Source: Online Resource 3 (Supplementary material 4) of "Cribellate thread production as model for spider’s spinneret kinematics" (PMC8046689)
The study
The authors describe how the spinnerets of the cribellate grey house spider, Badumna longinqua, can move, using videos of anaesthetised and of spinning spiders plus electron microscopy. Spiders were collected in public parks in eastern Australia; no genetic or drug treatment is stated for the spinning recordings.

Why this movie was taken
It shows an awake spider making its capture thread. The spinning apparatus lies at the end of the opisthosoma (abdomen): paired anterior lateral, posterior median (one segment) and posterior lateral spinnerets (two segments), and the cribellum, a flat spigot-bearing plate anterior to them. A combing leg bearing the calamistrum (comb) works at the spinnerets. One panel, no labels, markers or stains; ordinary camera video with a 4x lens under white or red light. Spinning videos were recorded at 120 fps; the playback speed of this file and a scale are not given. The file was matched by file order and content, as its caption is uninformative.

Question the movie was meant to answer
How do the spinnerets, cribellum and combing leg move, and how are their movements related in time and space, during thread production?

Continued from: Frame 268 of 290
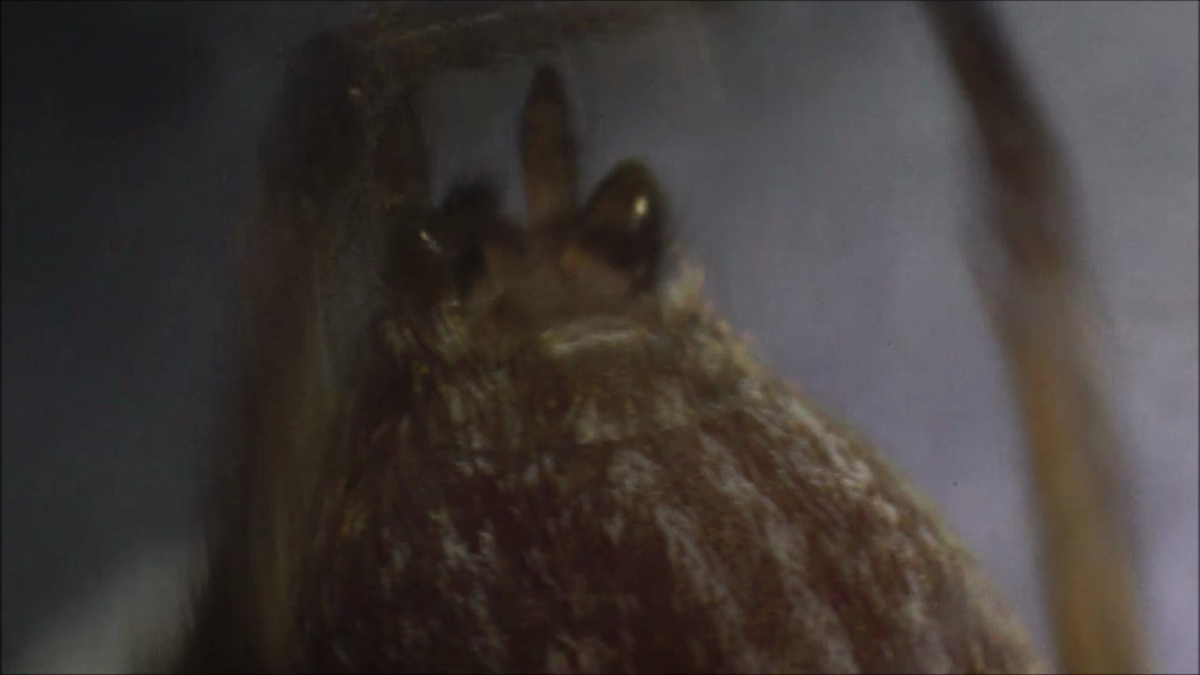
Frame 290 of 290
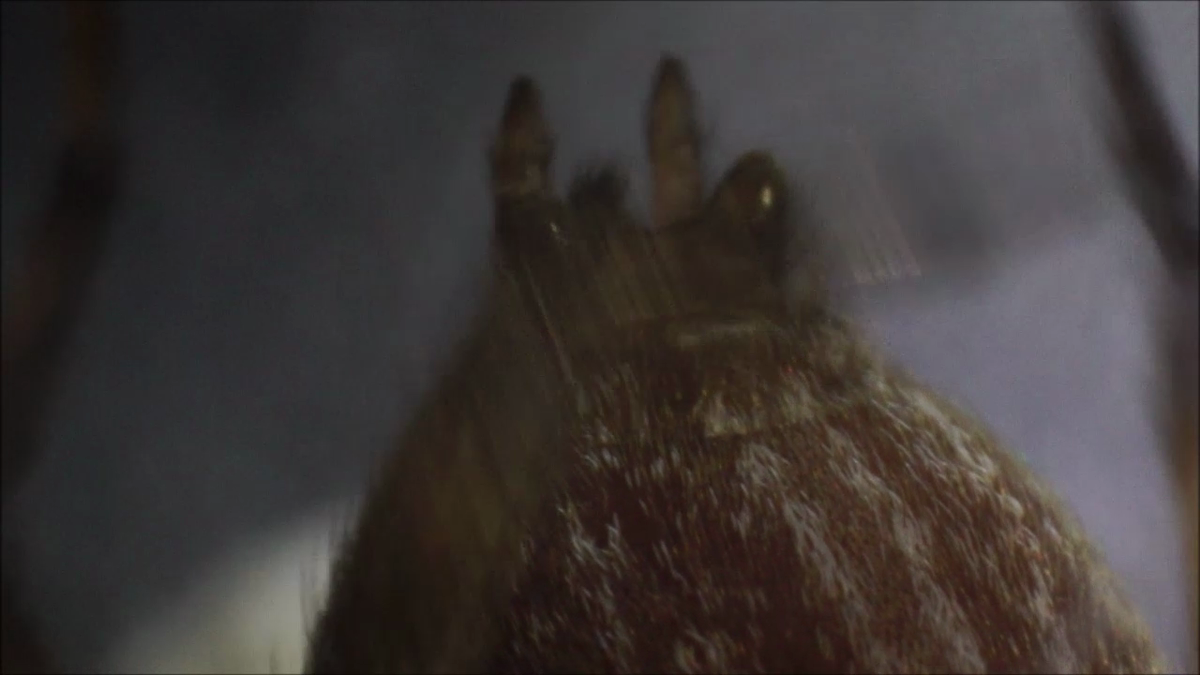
The spider completes its fourteenth pull and ends the recording in another fast reset, about 21 frames after the last, so the combing rhythm holds. The comb again starts at the front of the spinning field, braced on the strut leg, and moves backward much farther than the abdomen shifts lengthwise. Any attached nanofibres would be lengthening, though none are resolved. The whole body meanwhile drifts away from the combing leg's side.

The slender spinneret on that side leans toward the midline with its tip free behind the leg, again favouring active folding. As the comb passes, neither stands up in the gap. The visible one then rises, and both are upright as the leg whips forward.

The cribellar bars are bright mid-pull, then dim, close to the fold, once that spinneret is erect. The pale median lobes are still raised at this point and sink over the next few frames, as the plate broadens. The plate therefore begins its reset slightly before the probable posterior median spinnerets, in the same order as in earlier cycles. The sequence suggests separately controlled parts timed by a shared rhythm.

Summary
The spider makes capture thread by rhythmic combing. The calamistrum strokes backward from the cribellum, probably drawing nanofibres, while the spinnerets probably add and join supporting silk. Over 290 frames it made fourteen strokes, one about every 21 frames. If file frames are original 120 fps frames, that is just under six per second, slower than the 8–12 per second reported for other cribellate spiders (PMC4785983, PMC6872738), but playback speed is not given.

Each cycle began with the comb landing just in front of the cribellum, or crossing it, with both slender spinnerets upright (frames 1, 40, 208). The braced legs then moved backward together at a steady pace, both slender spinnerets folded, and the cribellar bars brightened. The comb passed the tips as a slender spinneret re-erected behind it (frames 53, 156). The leg slowed, the bars dulled, pale median lobes sank, and the legs swung forward within two or three frames, at least five times faster than the pull (frames 19, 101, 185, 290). The body drifted, but this order persisted, which suggests a shared motor rhythm, probably adjusted by sensory feedback.

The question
The movie answers partly. Leg timing is clear: a steady backward stroke, a short pause, then a fast reset, with the strut leg moving in step (frames 11–19, 101, 185). The slender, probably posterior lateral, spinnerets fold as the comb crosses their bases and are upright again before the reset (frames 46–53, 109–119, 171–179). The stout, probably anterior lateral, spinnerets hold nearly still. The pale lobes between them, probably the posterior medians, stand up during the pull and sink before the reset (frames 53, 199–207, 268). The cribellar bars brighten near folding and dull at the pull's end (frames 109, 185, 268), which probably reflects plate tilt. No fibres were resolved, and one view cannot show depth or separate active folding from contact.

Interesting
1. The cribellum seems to tilt every cycle. It is a narrow, glinting strip during the pull, then dulls and broadens into two rounded halves before the comb returns, while the neighbouring fold stays bright (frames 40, 185, 207). Perhaps it faces the comb for its pass, then turns along the pull. Anaesthetised spiders in the same study show the same broad, dull and narrow, bright appearances. Fairly sure of a movement, unsure of its direction. Filming from the side with marked cuticle would test it.

2. The probable posterior median spinnerets rise during the pull and sink just after the plate dulls (frames 202–205, 286–289), perhaps laying silk onto the mat. In uloborids the median spinnerets instead spread during the forward return (PMC4785983), so the timing may differ here. Low to moderate confidence: identity rests on their midline position, and a silk sheet could look similar. A less oblique view would settle it.

3. Slender spinneret folding may be active: one leans toward the midline with its tip free (frames 171, 213), perhaps to bring silk to the mat. In uloborids the posterior spinnerets move apart during the comb's backward stroke (PMC4785983); here they first fold, then stand apart again before the stroke ends. Moderately sure; pressure on hidden bases remains possible. Muscle recordings, or filming after the calamistrum is trimmed or the leg held clear, would separate these.

